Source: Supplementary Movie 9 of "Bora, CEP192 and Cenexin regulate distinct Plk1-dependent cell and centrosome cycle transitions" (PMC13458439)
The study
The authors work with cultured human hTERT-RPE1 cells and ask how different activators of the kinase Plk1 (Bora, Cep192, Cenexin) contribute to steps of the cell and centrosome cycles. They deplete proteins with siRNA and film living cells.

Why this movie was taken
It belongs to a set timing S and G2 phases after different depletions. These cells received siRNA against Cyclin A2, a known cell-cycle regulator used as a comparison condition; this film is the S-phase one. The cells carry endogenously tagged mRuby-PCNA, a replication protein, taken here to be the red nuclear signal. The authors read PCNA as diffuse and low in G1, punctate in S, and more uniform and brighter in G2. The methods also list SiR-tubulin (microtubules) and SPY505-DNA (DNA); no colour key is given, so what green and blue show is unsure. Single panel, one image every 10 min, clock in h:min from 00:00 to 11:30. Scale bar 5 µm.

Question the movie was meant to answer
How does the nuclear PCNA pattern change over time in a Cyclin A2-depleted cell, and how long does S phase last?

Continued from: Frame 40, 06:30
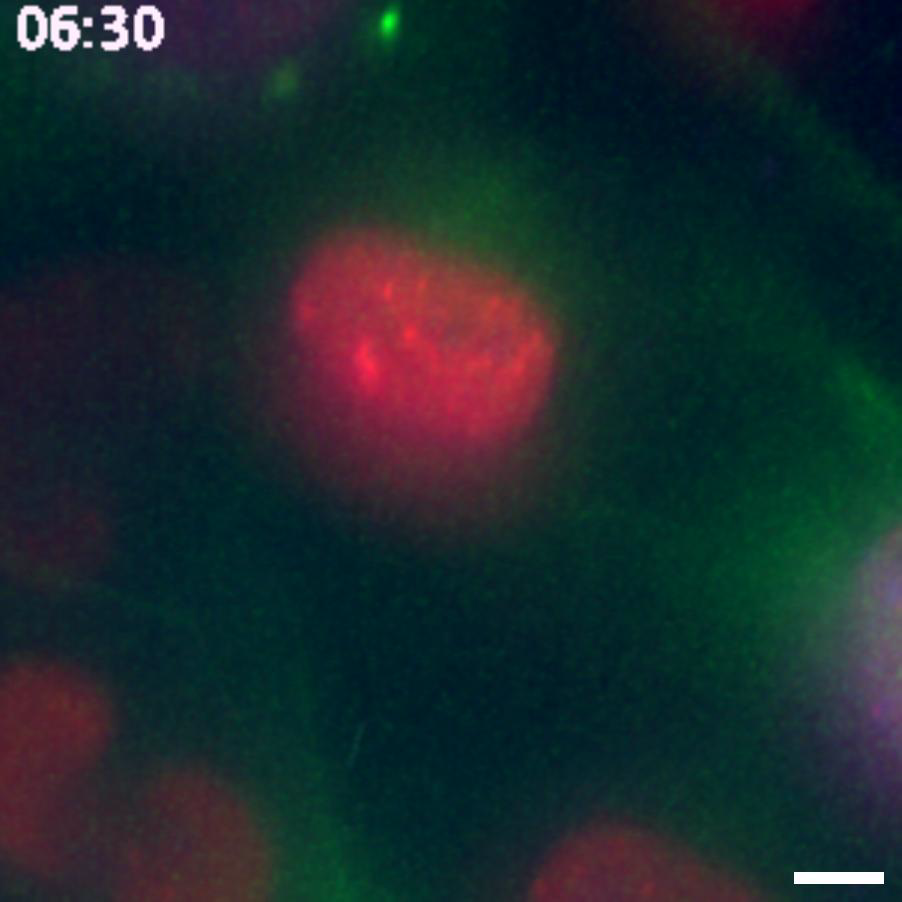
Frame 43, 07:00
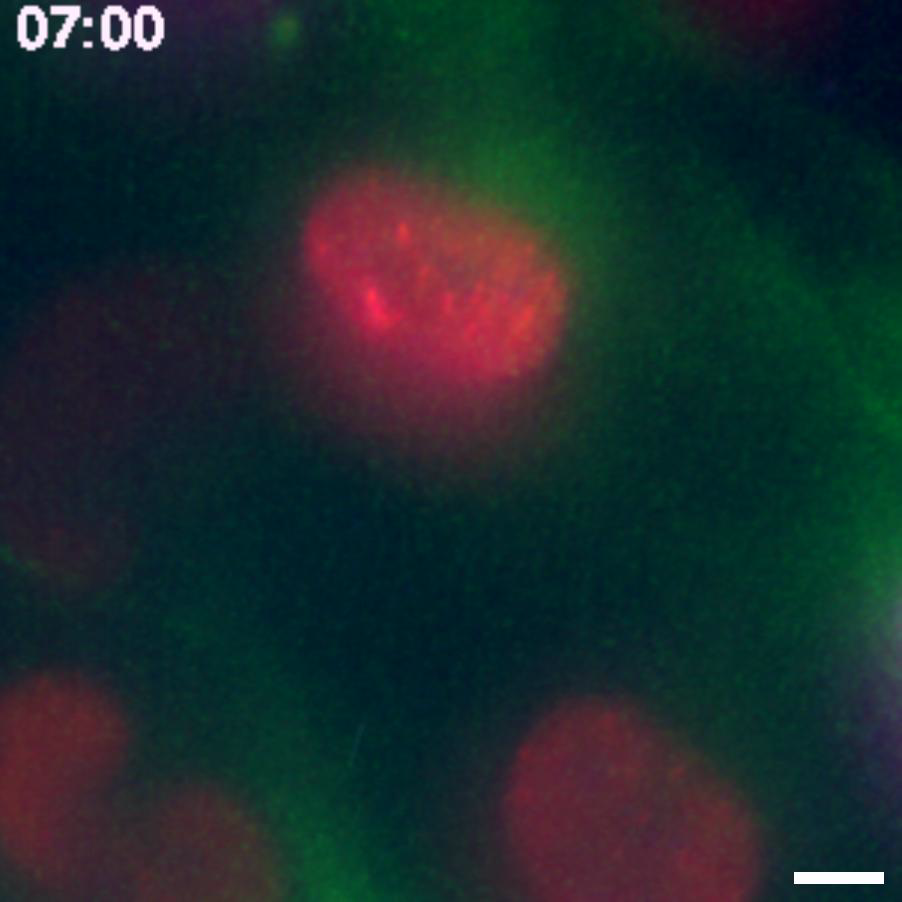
The bright cell is still in S phase, and the last part of its largest replication domain is holding on to its PCNA. The remnant stays a bright, slightly irregular streak, roughly 2.5 µm long and about 1 µm wide, much as at 06:10. The quick loss of clamps before then has therefore given way to a plateau of about 50 min, probably because a few forks or late-firing origins in this block are still working. Reduced Cyclin A2-CDK activity could slow that finish, but one cell without a control cannot show it.

Other sites turn over faster: the interior focus between the body and the probable nucleolus fades, while one near the opposite edge sharpens by 06:40 and persists. Small foci remain along the nucleolar border and far end, and the total is still about 20, so PCNA is far from uniform.

The nucleus moved another 3–4 µm, consistent with continued migration. A neighbour moving further into view has an even pool brighter than the faintest nuclei and a few weak, sharp foci. It may be replicating at a few sites, or carry repair foci, so G1 cannot be assumed.

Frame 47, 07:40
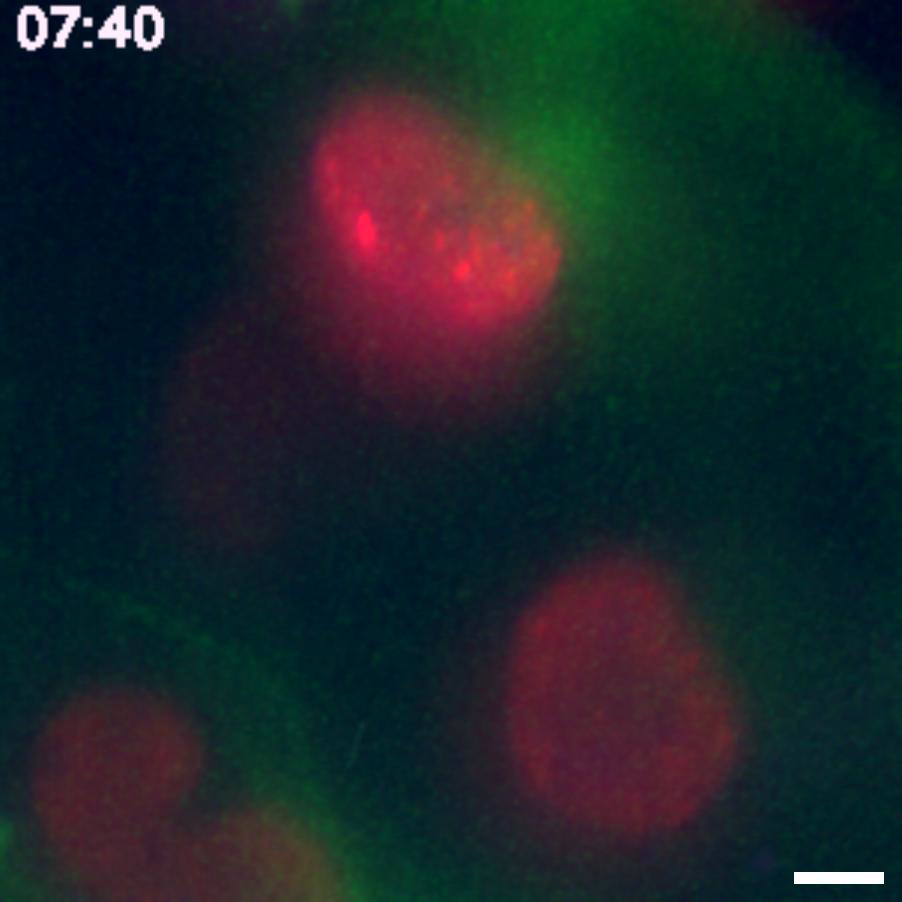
The bright cell is in late S phase, with its remaining replication confined to parts of the nucleus. The half away from the probable nucleolus is now mostly smooth, as the focus near the opposite edge faded by 07:20, probably because that domain finished. The remnant of the large PCNA body has lost its ragged end and become a compact spot about 2–2.5 µm long and 1 µm wide. It has brightened rather than dimmed, so some forks there probably remain loaded about 90 min after the rapid loss ended, although sharper focus may add to the brightness.

Around the nucleolus, small foci persist, and one beside it stands out clearly by 07:40. This could be late firing in perinucleolar heterochromatin or neighbouring foci coming together in view. A few weak foci also line the edge near the remnant. PCNA is therefore not yet uniform.

The nucleus moved another 3–4 µm. The neighbour now fully in view has an even pool with several small, sharp foci, mostly near its edge. They persist from 07:00, so G1 is not the obvious reading: a few active replication sites or repair foci are possible.

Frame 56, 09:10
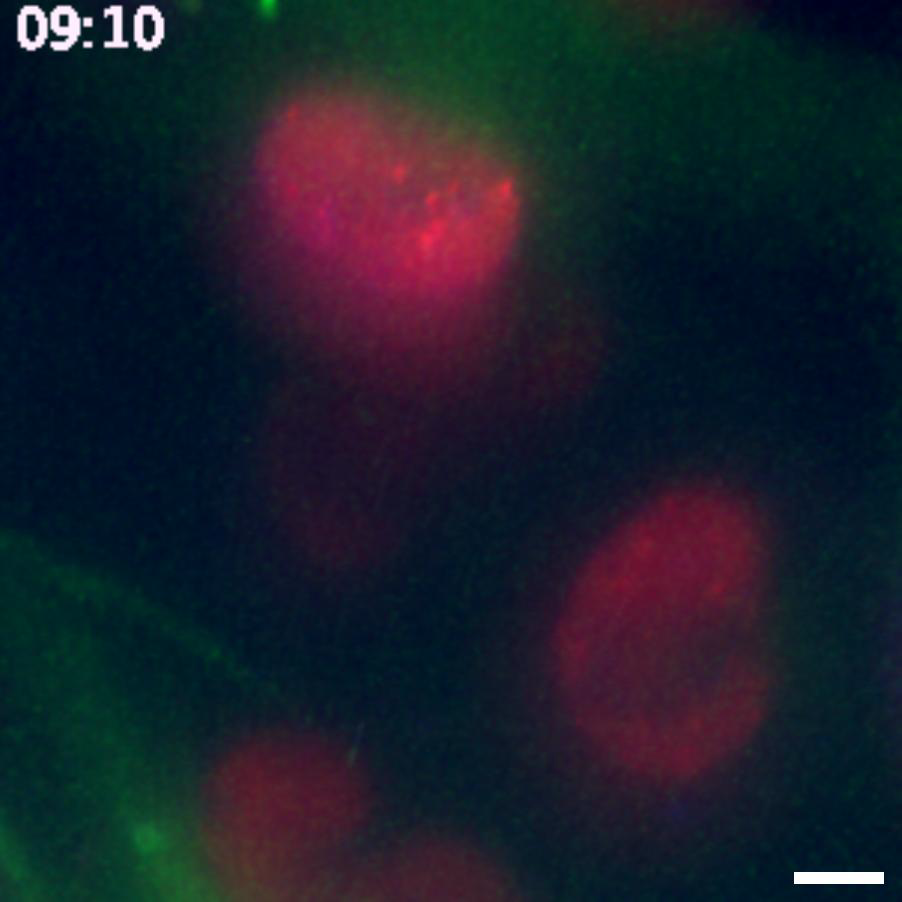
The bright cell has nearly finished its largest replication domain and is now copying mainly chromatin around the probable nucleolus and at the nuclear tip. The remnant of the large PCNA body stayed bright until about 08:20, dimmed by 08:40 and had almost merged with the nucleoplasmic pool by 09:10. Clamps have probably come off as its last forks met. Foci elsewhere remain distinct, so overall defocus is unlikely to explain the loss, though tilt may contribute. The dense DNA patch remains at full contrast there, so the compact chromatin has outlasted its PCNA, as a heterochromatin block such as the inactive X would.

Beside the nucleolus, foci gathered into a stronger elongated cluster by 08:40, then began to shrink. On the other nucleolar border a compact focus flared at 08:50 and was fading by 09:10, showing that single domains can still start and finish within about half an hour. The opposite half is mostly smooth. S phase has therefore lasted at least 9 h 10 min, without uniform G2 PCNA yet.

The larger neighbour's nucleus became indented from about 08:10, probably through cytoskeletal pressure during movement, and keeps about ten weak foci, so it may still be replicating at a few sites.

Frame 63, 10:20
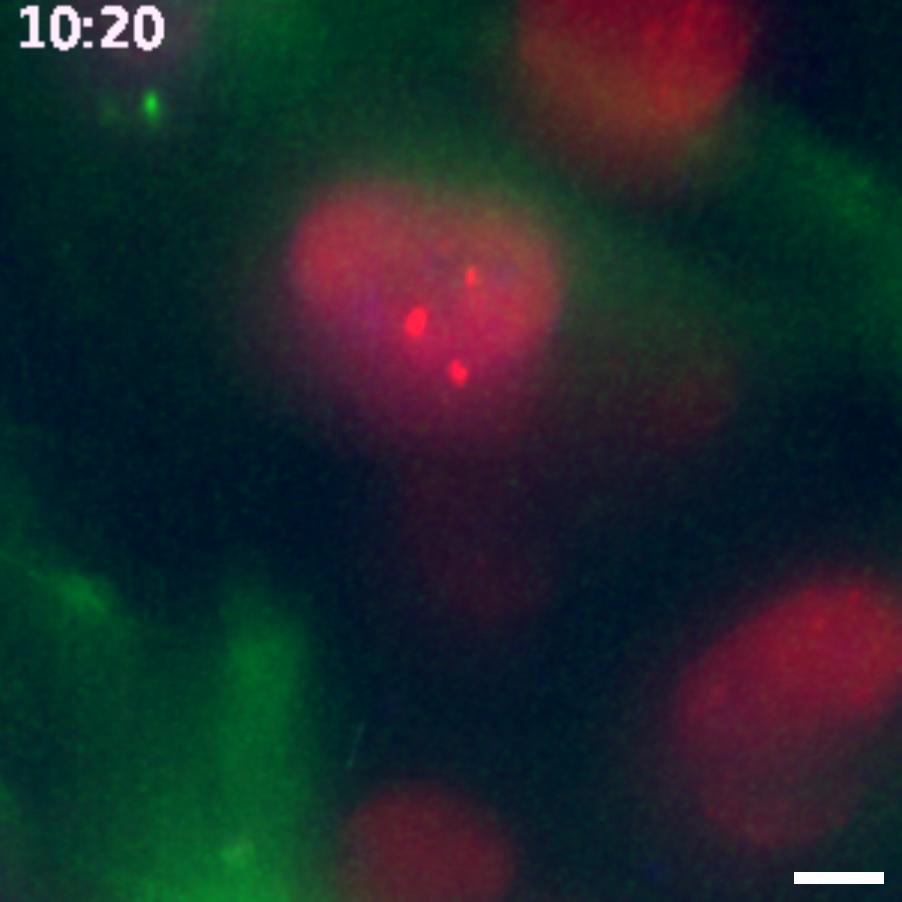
The bright cell is in the final stretch of S phase, with visible replication now concentrated in three compact domains while the rest of its PCNA is almost uniform. The perinucleolar cluster and the focus at the nuclear tip faded first, as expected when their forks meet and clamps come off. As they faded, one existing focus near the nucleolus persisted, a second appeared by 09:20 and a third, at first very faint, by 09:30. All three were bright and compact by 10:00.

Two of these foci lie away from the nucleolus, so the last chromatin to be copied is not simply perinucleolar. None lies on the dense DNA patch that carried the large body, where PCNA is now at the nucleoplasmic level. In other human cells, a few large foci mark the end of S, often in satellite heterochromatin, so that is a plausible identity. Stalled forks or repair could also hold PCNA, but sequential firing seems likelier: by 10:20 the first focus is shrinking while the second has grown to nearly 2 µm long.

S phase has lasted at least 10 h 20 min. A brighter, finely mottled neighbour moving into view may also be replicating, but its focus is poor.

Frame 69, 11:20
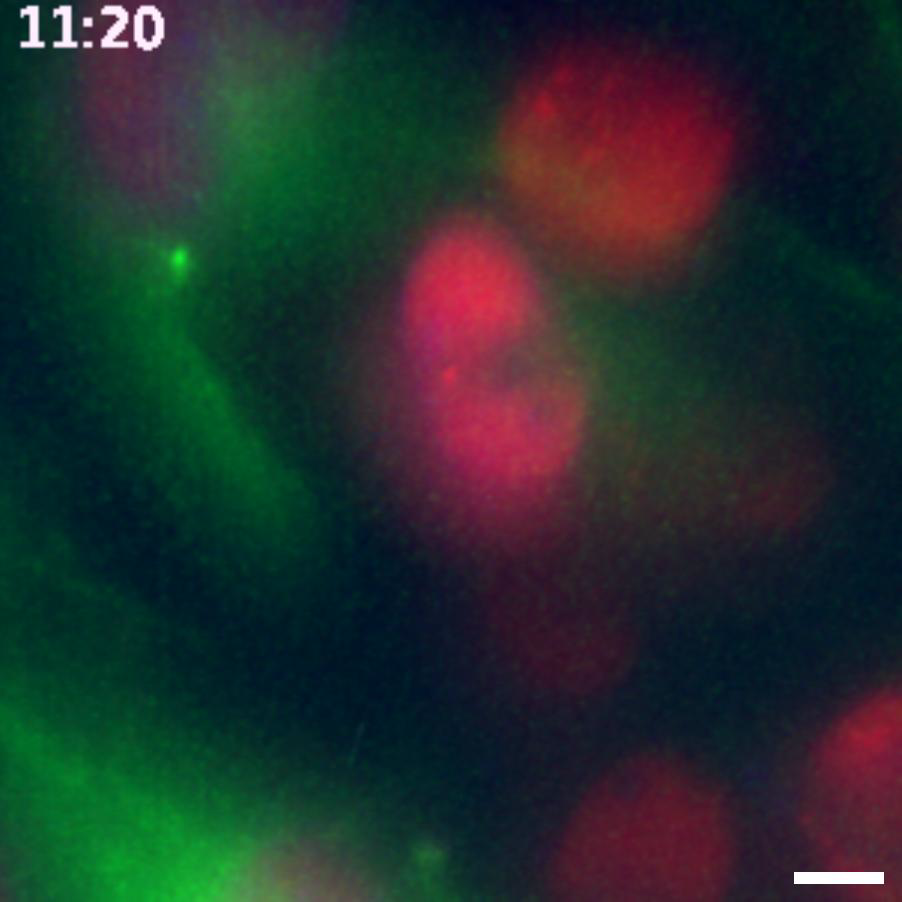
The bright cell is completing S phase, as its last three visible replication domains shut down one after another. The focus nearest the probable nucleolus and the one farther along the nucleus shrank from 10:30, were faint traces at 10:50 and were gone by about 11:00–11:10. The largest stayed bright until 10:50, then dwindled to a weak dot under 1 µm across by 11:20. Because it stayed sharp while the others vanished, defocus is unlikely to explain their loss. Orderly shrinkage fits final forks meeting and clamps coming off, and makes persistent stalled forks less likely.

The remaining PCNA is nearly uniform except over the darker nucleolar region, approaching the G2 pattern. The pool looks brighter, but the nucleus also turned and narrowed, so greater thickness or sharper focus may contribute. S phase has lasted at least 11 h 20 min; without its start, a delay cannot be assigned to Cyclin A2 loss from this cell alone.

The mottled neighbour shows a few foci near its edge from about 10:40–11:00, strengthening the case that it is replicating.

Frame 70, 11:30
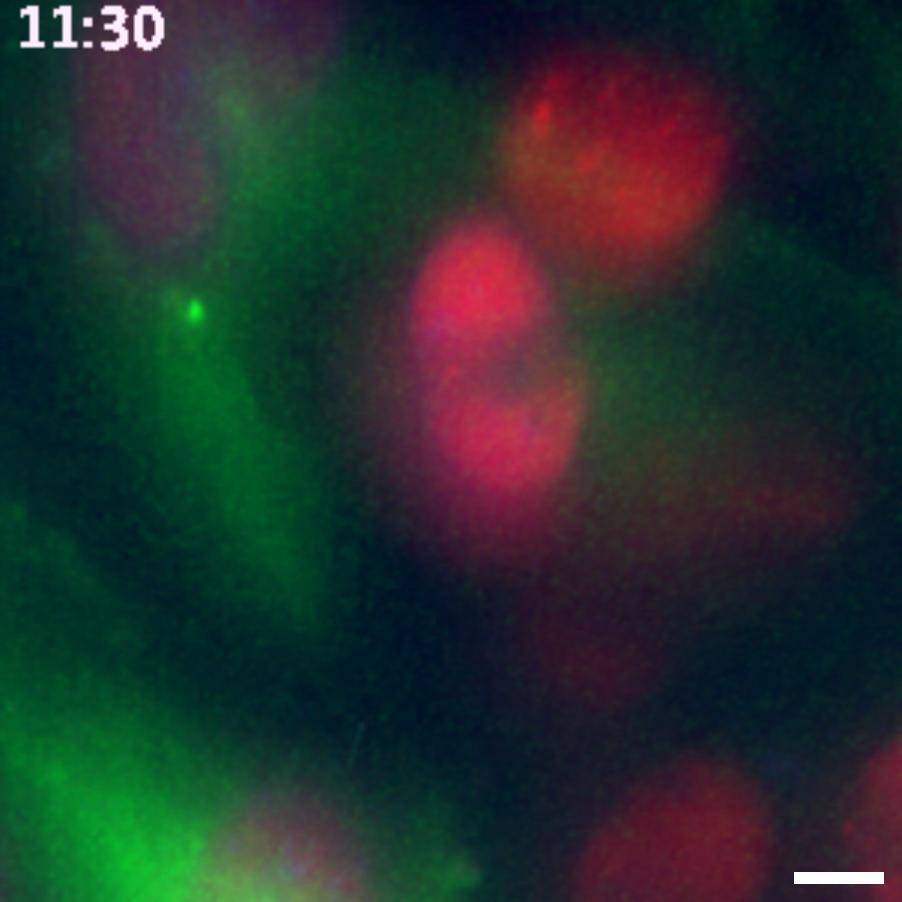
The bright cell is at the very end of S phase: its last visible replication domain has released nearly all its PCNA, leaving the even, bright nucleoplasmic pool expected at G2 entry. The weak dot of 11:20 has lost about half its contrast by 11:30 but is still just detectable, so a few last forks may remain; only the nucleolar region stays darker. The loss continues 40–50 min of steady shrinkage, so the last forks meeting and their clamps coming off is the better reading. A stable, uniform G2 pattern is not yet shown.

S phase therefore lasted at least about 11 h 30 min, plus any unseen part before filming. Mean S phase is 7.6–10.1 h across three human cell types including RPE1 (PMC6423720), so this one looks slow. Its foci also thinned out over hours rather than collapsing together, which matches earlier work in which Cyclin A2-depleted cells lost the sharp drop in PCNA foci at the S/G2 border (PMC7812317). Reduced Cyclin A2-CDK activity firing fewer or later origins could explain this, but imaging stress or cell-to-cell variation could too.

The mottled neighbour keeps a focus near its edge, now more distinct, supporting ongoing replication.

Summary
PCNA clamps hold DNA polymerases on their template. Loaded clamps appear as foci, and free clamps fill the nucleoplasm. The bright cell was already replicating at 00:00, with some two dozen small foci. One patch of dense DNA, present from the start, gained PCNA from about 00:50, became a rounded PCNA body by 03:20–03:30 and reached about 3 µm by 04:10–04:50. It stayed near that size until about 05:20, probably with loading and unloading near balance, then thinned by 06:10. Its remnant lasted until about 09:10, while the dense DNA itself persisted.

Other foci stayed numerous until about 05:20, halved by 06:10 and thinned slowly after 09:00, with late activity around the probable nucleolus. Three compact domains formed the last visible wave around 10:00, and the final one shrank between 10:50 and 11:30 to a barely detectable trace in an almost uniform pool. Forks meeting and clamps coming off best explain this orderly loss.

More than 11 h of replication followed the opening frame, so early-to-mid S fits it best. Neighbours were not synchronous: some had low PCNA without clear foci, one carried a few weak foci for hours, and one showed foci near the end.

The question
The movie answers partly. In this cell, PCNA goes from many foci (00:00), to a large body among smaller foci (04:10), to fewer late domains (06:10, 07:40), to three (10:00), then to a bright, nearly even pool (11:30). The end of S is fairly clear, close to 11:30, though a faint trace remains and no stable uniform period follows. The start is not shown. If the clip was cut to begin at S entry, S lasted about 11 h 30 min; otherwise this is a minimum. Mean S phase is 7.6–10.1 h across three human cell types including RPE1 (PMC6423720). The study's control S-phase film runs only from 00:00 to 04:30, and its foci collapse from over 40 to almost none in the last 40 min; here the decline took hours. That fits a report that Cyclin A2-depleted cells lose PCNA foci gradually rather than sharply (PMC7812317). The control film also opens with foci present, so the two lengths may not be comparable, and one cell of each cannot prove a delay.

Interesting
First, one dense DNA patch held extra PCNA for about eight hours, from 00:50 to 09:10, with a heavy phase of two to three hours and a long tail. It may be the inactive X, which in mouse myoblasts replicates as one patch in about 80 min (PMC11514477), so a slow finish would be notable. Its persistence and its dense DNA are clear, its identity a guess. XIST or H3K27me3 staining after filming, compared with control cells, would test it.

Second, the last three domains became bright together around 10:00 but finished separately, two by about 11:00 and one near 11:30. None lies on the dense DNA patch. They could be satellite blocks of different size, or regions short of origins. I am fairly sure of the order, less of the cause. EdU pulses with satellite FISH would identify them; γH2AX and RPA staining would test for stalled forks.

Third, the nucleus turned and travelled while replicating, carrying domains with it. Forces from microtubules or actin are plausible; the movement is clear, its driver unseen. Dynein inhibition or disrupting LINC-complex links would test this, and whether replication timing depends on it.

